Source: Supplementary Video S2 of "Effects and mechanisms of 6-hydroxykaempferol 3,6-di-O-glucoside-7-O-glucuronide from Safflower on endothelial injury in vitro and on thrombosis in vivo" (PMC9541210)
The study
The authors test HGG, a flavonol glycoside from safflower, on human endothelial cells deprived of oxygen and glucose, and in wild-type (AB) zebrafish larvae given phenylhydrazine (PHZ) to induce thrombosis.

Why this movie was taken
It belongs to the zebrafish part, which examines the caudal vein and its blood flow. Six panels. Top: Control (no PHZ), Model (PHZ only), Aspirin 100 µM (positive control). Bottom: HGG 1, 10 and 100 µM. Embryos were pretreated with drug or DMSO; at 72 h post-fertilisation all but controls received 3 µM PHZ, with drug continued, for 24 h. Transmitted-light microscope view, apparently unstained, no fluorescent marker. A red arrow in each panel marks a spot in the tail; its target is not stated, but is probably the caudal vein. No clock or scale bar is visible in the supplied frames; frame interval is not stated.

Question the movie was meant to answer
How does blood movement in the tail compare between the six treatments?

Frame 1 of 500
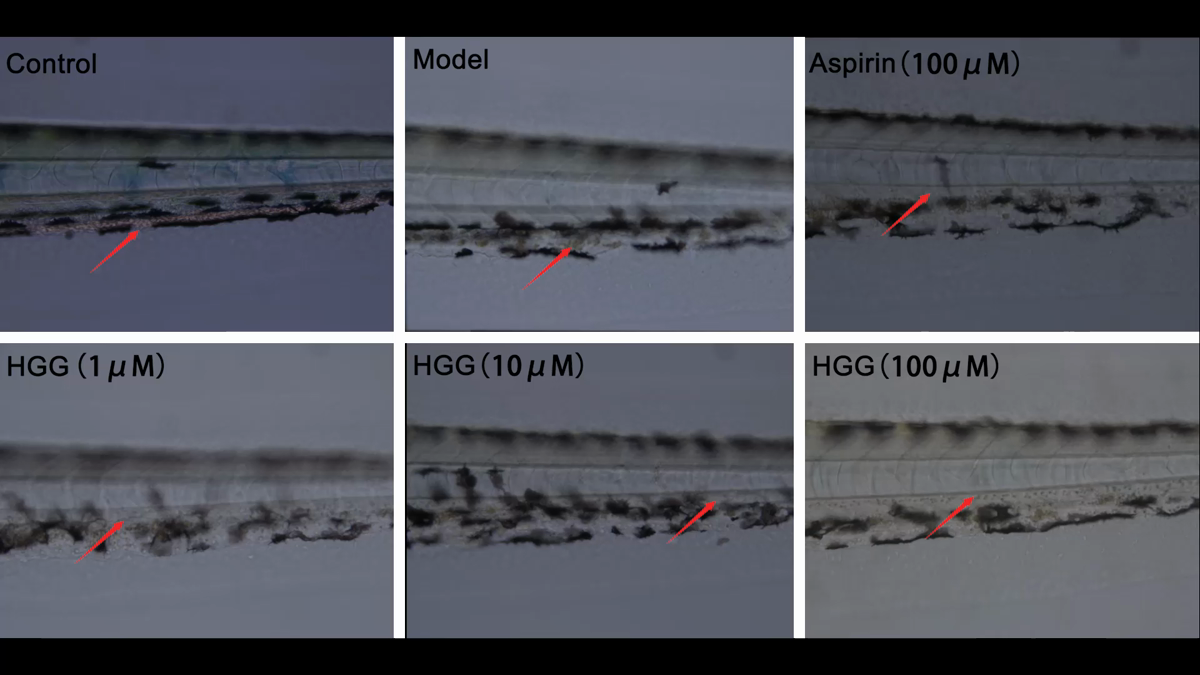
Each panel shows the tail of a zebrafish larva about four days old, thin enough for transmitted light to reveal its circulation without a label. The notochord, stiffened by large vacuolated cells whose curved boundaries are visible, runs between the trunk muscles, and melanophores form dark stripes along the back and belly. In larvae of this age, the heart drives nucleated red cells tailward through the caudal artery, just beneath the notochord; they turn near the tail tip and return through the caudal vein, which lies more ventrally within blood-forming tissue.

PHZ is known to oxidise haemoglobin and injure red cells, which can then stick to one another and to damaged endothelium. Aspirin blocks the cyclooxygenase that supplies thrombocytes with thromboxane. The test is whether HGG also preserves flow.

The 24 h PHZ exposure has probably already acted. The control holds a dense granular band between its ventral pigment stripes, consistent with a vein packed with red cells; the other larvae show patchier texture there, partly hidden by melanophores. The arrows in the aspirin and HGG larvae sit closer to the notochord, perhaps marking the artery, so vessels may not match across panels. One still cannot separate flowing from stalled blood.

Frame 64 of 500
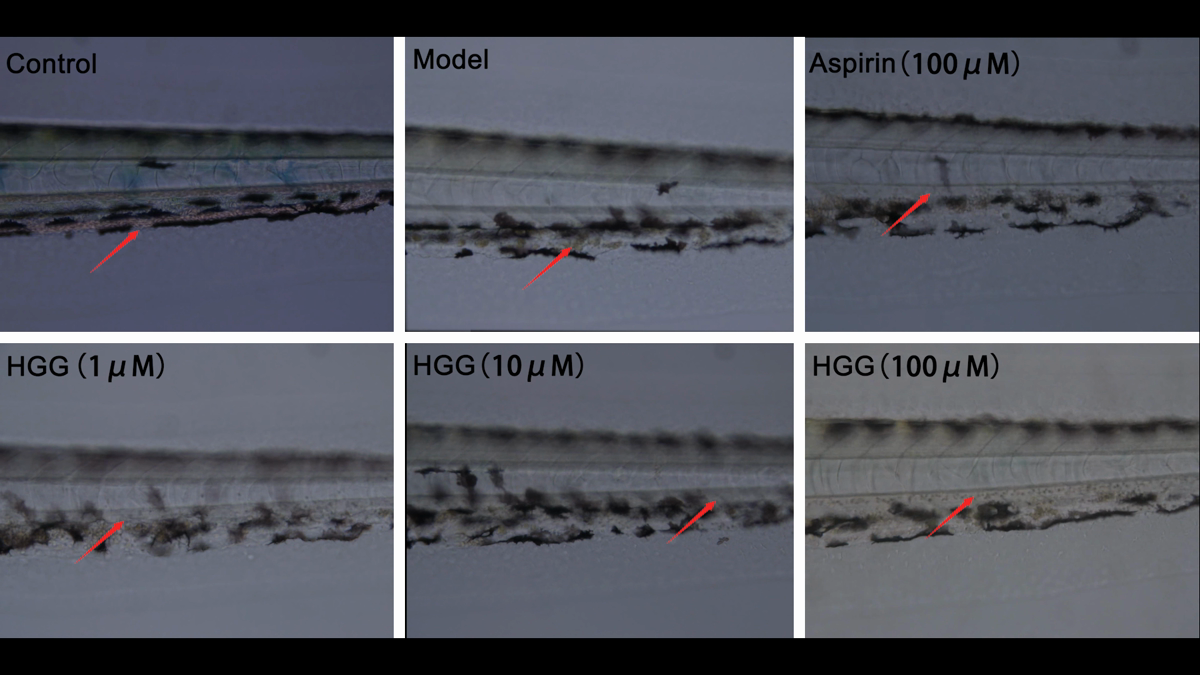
Blood is circulating in the control and the drug-treated larvae, whereas the PHZ-only tail shows no moving cell. In the control, red cells stream tailward through the artery just beneath the notochord and return headward in the dense ventral band, which is therefore a flowing vein. The venous pattern advances a little over half as far per image as the arterial one, as expected if the same blood returns through a wider channel. Cells also pass through the thin intersegmental vessels that cross the notochord.

Aspirin and 1 µM HGG larvae carry separate, traceable cells tailward in the artery, and the arterial grain of the 10 and 100 µM larvae is constantly replaced. The PHZ-only larva blurs and sharpens again, a focus change rather than a clot forming or clearing. Its pale sub-notochord strip and the yellowish clumps near its arrow stay fixed. The trunk muscles do not contract, so body movement is not mistaken for flow; the larvae are probably anaesthetised.

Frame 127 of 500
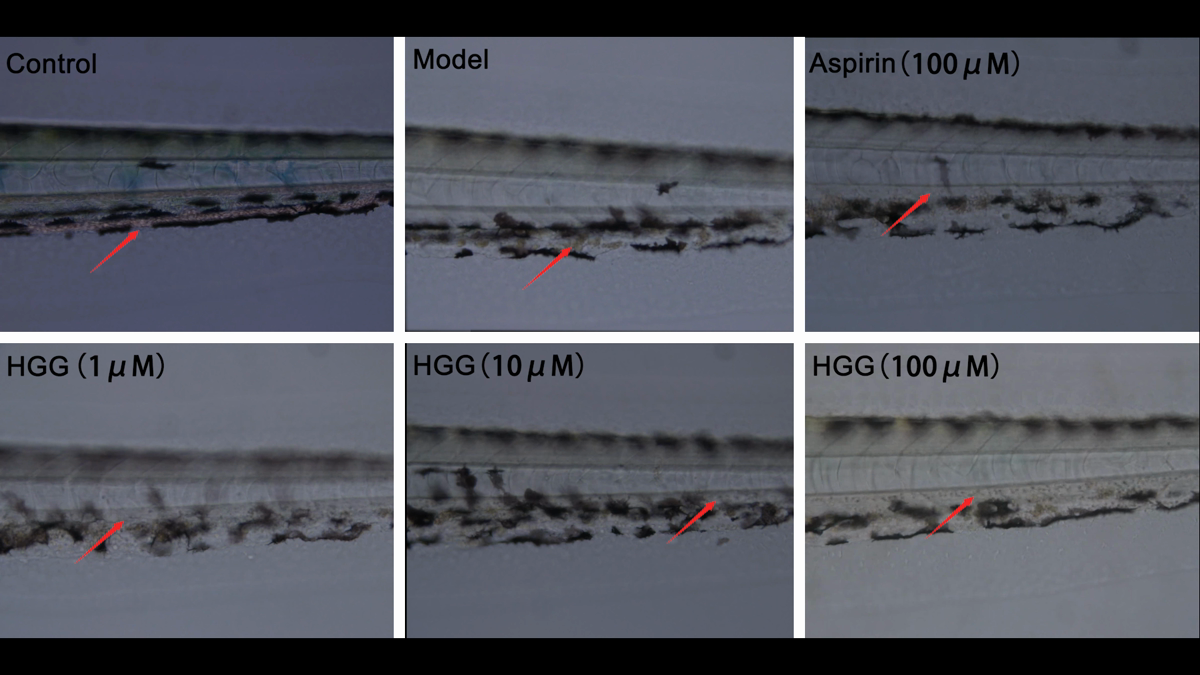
The same difference persists: five larvae have moving blood and the PHZ-only larva does not. In the 100 µM HGG larva, the dark grains in the strip beneath the notochord are replaced from image to image and are most simply red cells in the caudal artery; cells also climb from ventral to dorsal in an intersegmental vessel, as in a branch fed by that artery. In the 1 µM larva separate cells travel tailward, and in the 10 µM larva the arterial grain also advances tailward, though its cells move too far between images to follow easily.

The deeper yellowish-brown patches of the 100 µM larva stay put beside this flow, so they are not evidence that circulation has stopped. They may be pigment cells or blood-forming tissue. The PHZ-only larva is now in better focus in its ventral tail, yet its clumps near the arrow are equally fixed and nothing passes them. That fits stalled or missing red cells, but the clumps themselves cannot be called a thrombus.

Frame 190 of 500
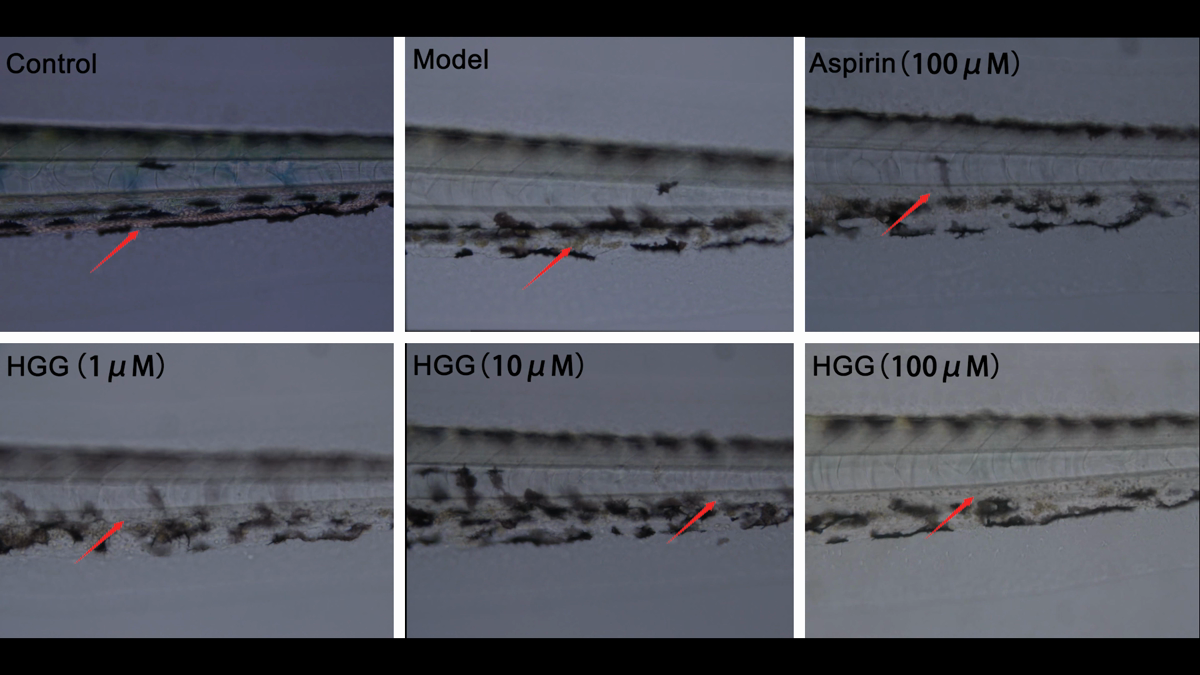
Circulation continues in the control, aspirin and HGG larvae, and the aspirin artery shows how sparse its blood is. Around frame 156 to 170, a loose group of red cells enters from the head side and moves tailward past the arrow, following a stretch with only scattered cells. Each cell advances about one cell length or slightly more between successive distinct images. The vessel is therefore open, but it carries far fewer visible cells than the control's vein, which keeps its continuous haemoglobin-tinted band flowing headward.

The 1 µM HGG larva goes out of focus and recovers, while red cells keep moving tailward in its artery. In the 100 µM larva, a dark streak travels headward in the ventral tail around frame 177 to 188, a sign of venous return.

The PHZ-only larva has neither the tinted band nor a moving cell. PHZ is known to destroy red cells (PMC6599434), so anaemia as well as obstruction could contribute to its empty-looking vessels.

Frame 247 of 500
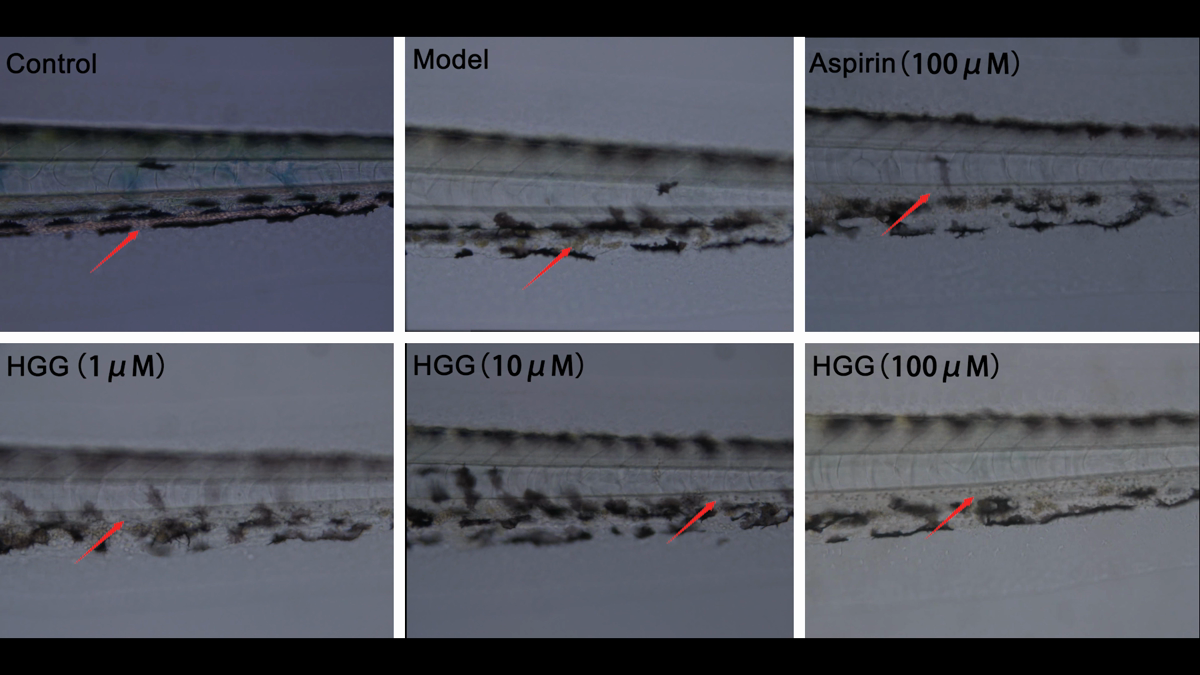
Flow remains steady in five larvae and absent from the PHZ-only tail. In the 1 µM HGG larva, well-spaced red cells run tailward in the artery, speeding and slowing in a regular beat, and a few climb from ventral to dorsal through an intersegmental vessel. The branch is therefore open, and the arterial drive still reaches it.

The control also beats: its arterial cells surge about once every 14 frames, as expected when each contraction of the heart pushes blood along the tail, while its venous band keeps moving headward.

The aspirin larva keeps a brownish granular patch just below the arrow. The patch is fixed, whereas separate cells pass along the artery above it, so the arrowed region includes open artery beside stationary pigment or tissue. No vessel visibly opens or closes. The PHZ-only clumps remain motionless with no cells passing, so the contrast is in blood movement as well as blood colour.

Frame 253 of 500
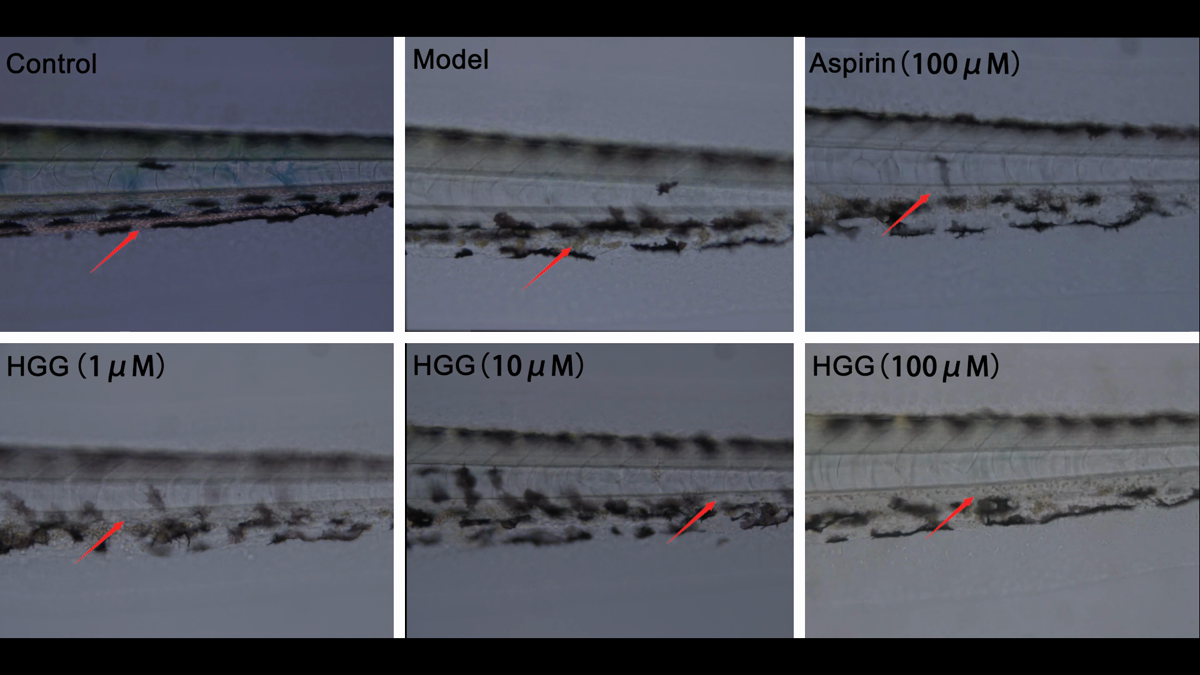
Red cells move measurably even across these few consecutive frames. The control's venous pattern steps headward while the neighbouring melanophores stay fixed. In the aspirin and 1 µM HGG larvae, arterial cells step tailward by roughly one cell length between distinct images.

The 10 µM HGG larva shows many small dark cells in the strip beneath the notochord, and their arrangement changes between images while every pigment cell nearby holds its shape. In the 100 µM larva, dark cells fill the same strip and also line a short curved channel near the ventral melanophores. Open arterial flow therefore coexists with fixed yellowish patches in the same tails.

The PHZ-only larva shows no such rearrangement in the artery position or around its arrow. At this brief scale the contrast is not one of slow clot growth: the untreated-PHZ tail simply lacks the passage of cells that the other larvae show. Repeated images occur in the recording, so the real speed cannot be worked out.

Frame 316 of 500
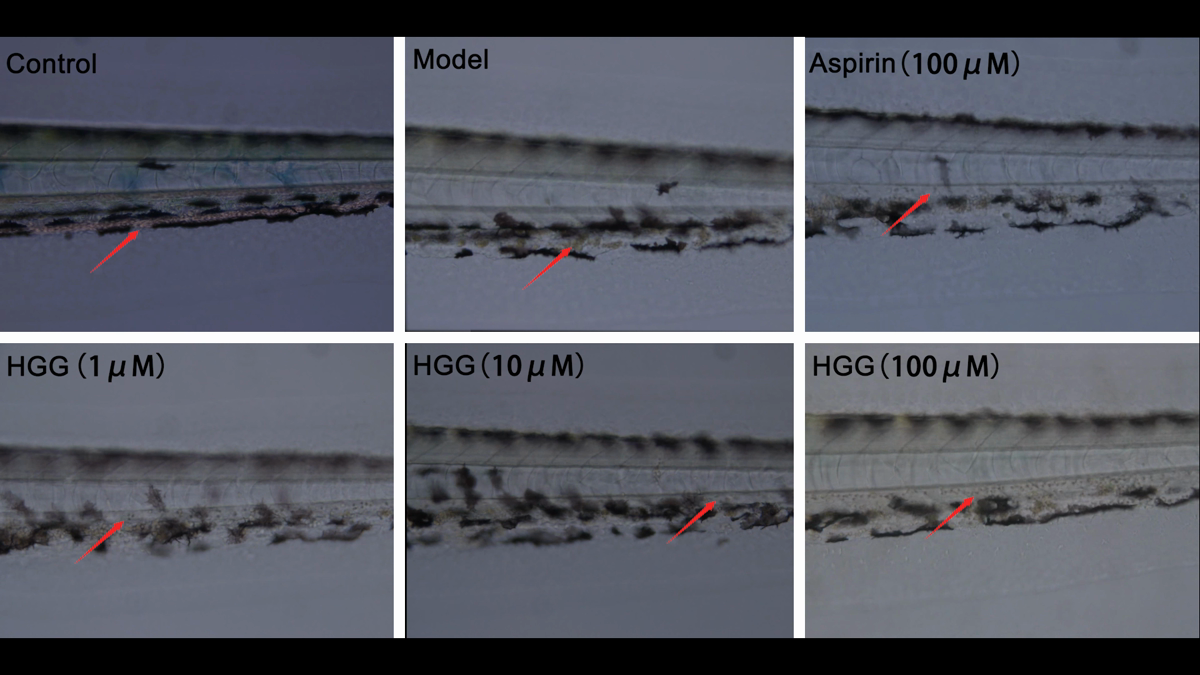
The arterial stream can now be followed cell by cell in the 1 µM HGG larva. From frame 258 to 269, small dark red cells pass tailward beneath the notochord while the melanophores and yellow pigment patches around them stay still. The spacing between cells is wide, so this artery is open but carries thin blood, plausibly because PHZ has destroyed many red cells.

The aspirin larva shows the same pattern, with separate cells moving tailward past the arrow and through the strip under the notochord. In the 100 µM HGG larva the artery is more crowded, and in the tailward part of its ventral tail cells move headward, completing the loop through the vein. The control keeps dense flow in both directions.

The PHZ-only larva is in stable focus through this interval, yet no dark cell crosses its artery position, its intersegmental spaces or the tissue at its arrow. Lost circulation in the visible tail is the best reading there, while its cause remains open.

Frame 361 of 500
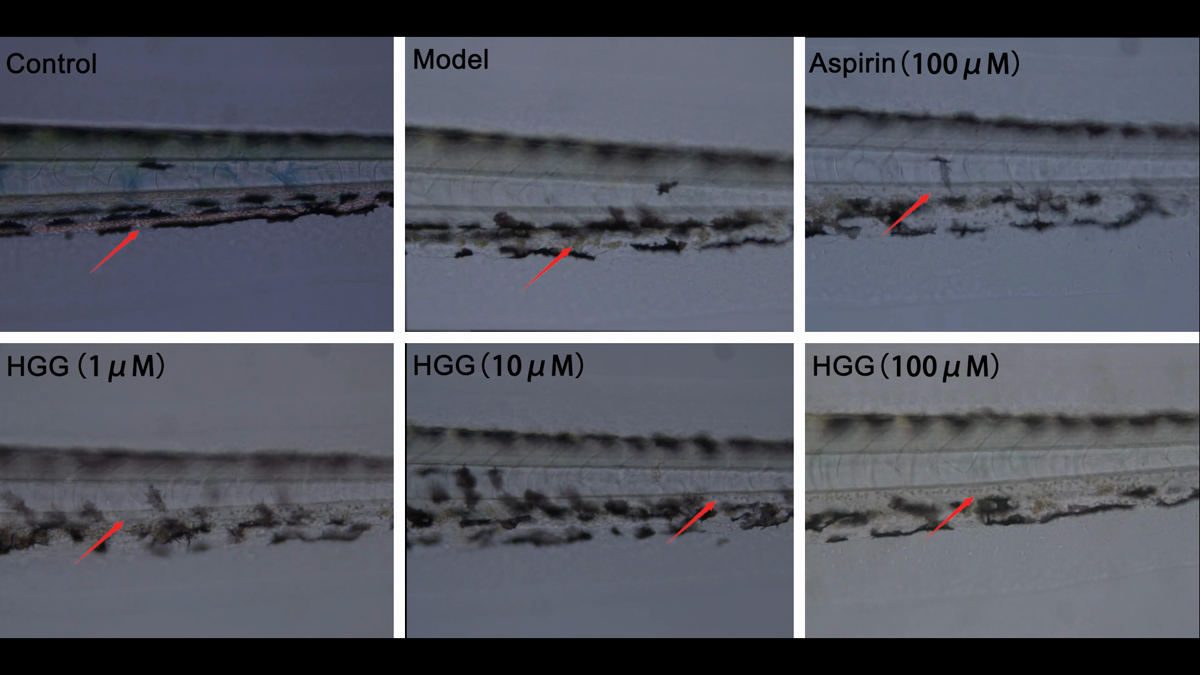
Venous return becomes clearest in the aspirin larva as the focus moves. From about frame 330, a branched melanophore over the flank sharpens and the notochord edge and part of the ventral pigment soften; the pigment cell has not moved. With this focus, pale channels between the ventral melanophores show cells travelling headward, opposite to the tailward stream in the artery. Aspirin-treated blood therefore reaches the venous side and returns, even though it is sparse and the brownish patches beside it stay fixed.

In the 1 µM HGG larva, small dark cells continue tailward between notochord and ventral melanophores. The 10 µM larva's cells also keep moving tailward, and the 100 µM larva keeps a crowded, moving artery with some headward movement in its vein.

The control's haemoglobin-tinted vein keeps flowing headward. The PHZ-only larva still has no moving cell and keeps its yellowish clumps in place. All the PHZ-exposed larvae given a drug thus differ from the one given none.

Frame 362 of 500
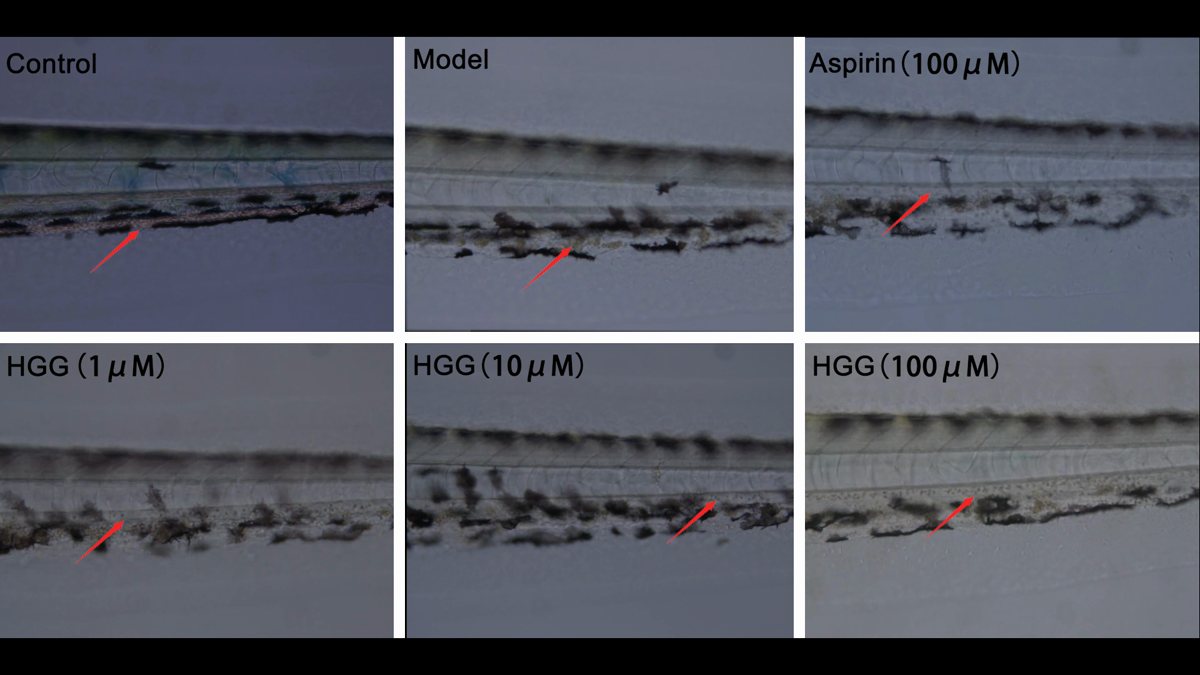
Even this single step moves blood. In the 1 µM HGG larva, the compact dark red cells beneath the notochord shift to new positions between the two frames, while pigment cells stay in place, and over the neighbouring images the cells continue tailward. Compact outlines show that the exposure freezes them; they do not mean that the cells are stationary.

Their separate spacing fits a vessel carrying few red cells, as expected if PHZ has destroyed many. Blood can therefore be thin and still flow, which separates anaemia from blockage in this larva.

The yellowish-brown granules deeper in the same tail stay in place as the cells pass above them. They may be pigment or blood-forming tissue, and red cells held in small channels cannot be excluded. The control's grain also changes in its artery and vein. In the PHZ-only larva the step brings no cell displacement at the artery position or arrow, so one step agrees with the longer record.

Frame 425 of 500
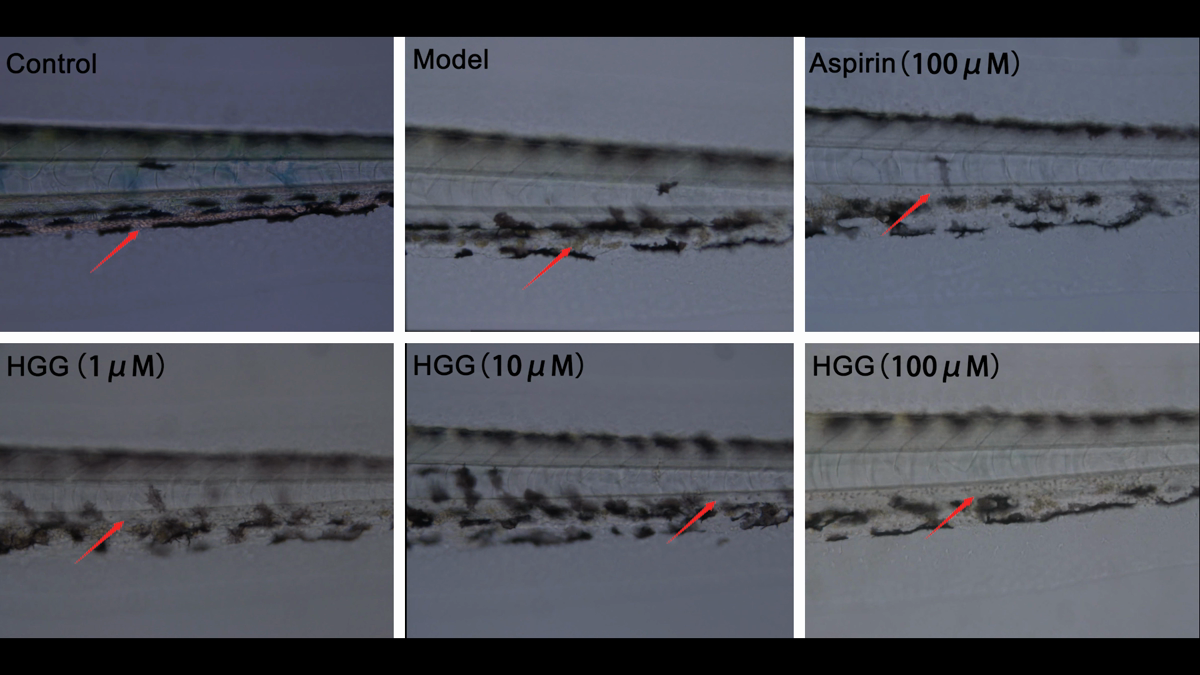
Circulation continues unchanged in kind: blood moves in the control, aspirin and all three HGG larvae, and is not seen to move in the PHZ-only tail. In the 1 µM HGG larva, dark compact red cells keep running tailward in the artery while the neighbouring pigment cells hold their outlines. The illumination dims and the tissue softens, so fainter cells here do not mean weaker flow. The yellowish-brown granules deeper in the tail remain in place beside the stream.

The aspirin larva's flank melanophore softens as its ventral melanophores sharpen, reversing the earlier focus change. Its artery carries cells tailward before and after, so the clearer ventral tissue is not recovered flow. Headward movement can still be detected in its ventral channels. The 100 µM HGG larva likewise shows cells moving headward in the tailward part of its vein.

No vessel opens, closes or sheds a clot. The PHZ-only clumps near the arrow remain fixed, with no cells passing them.

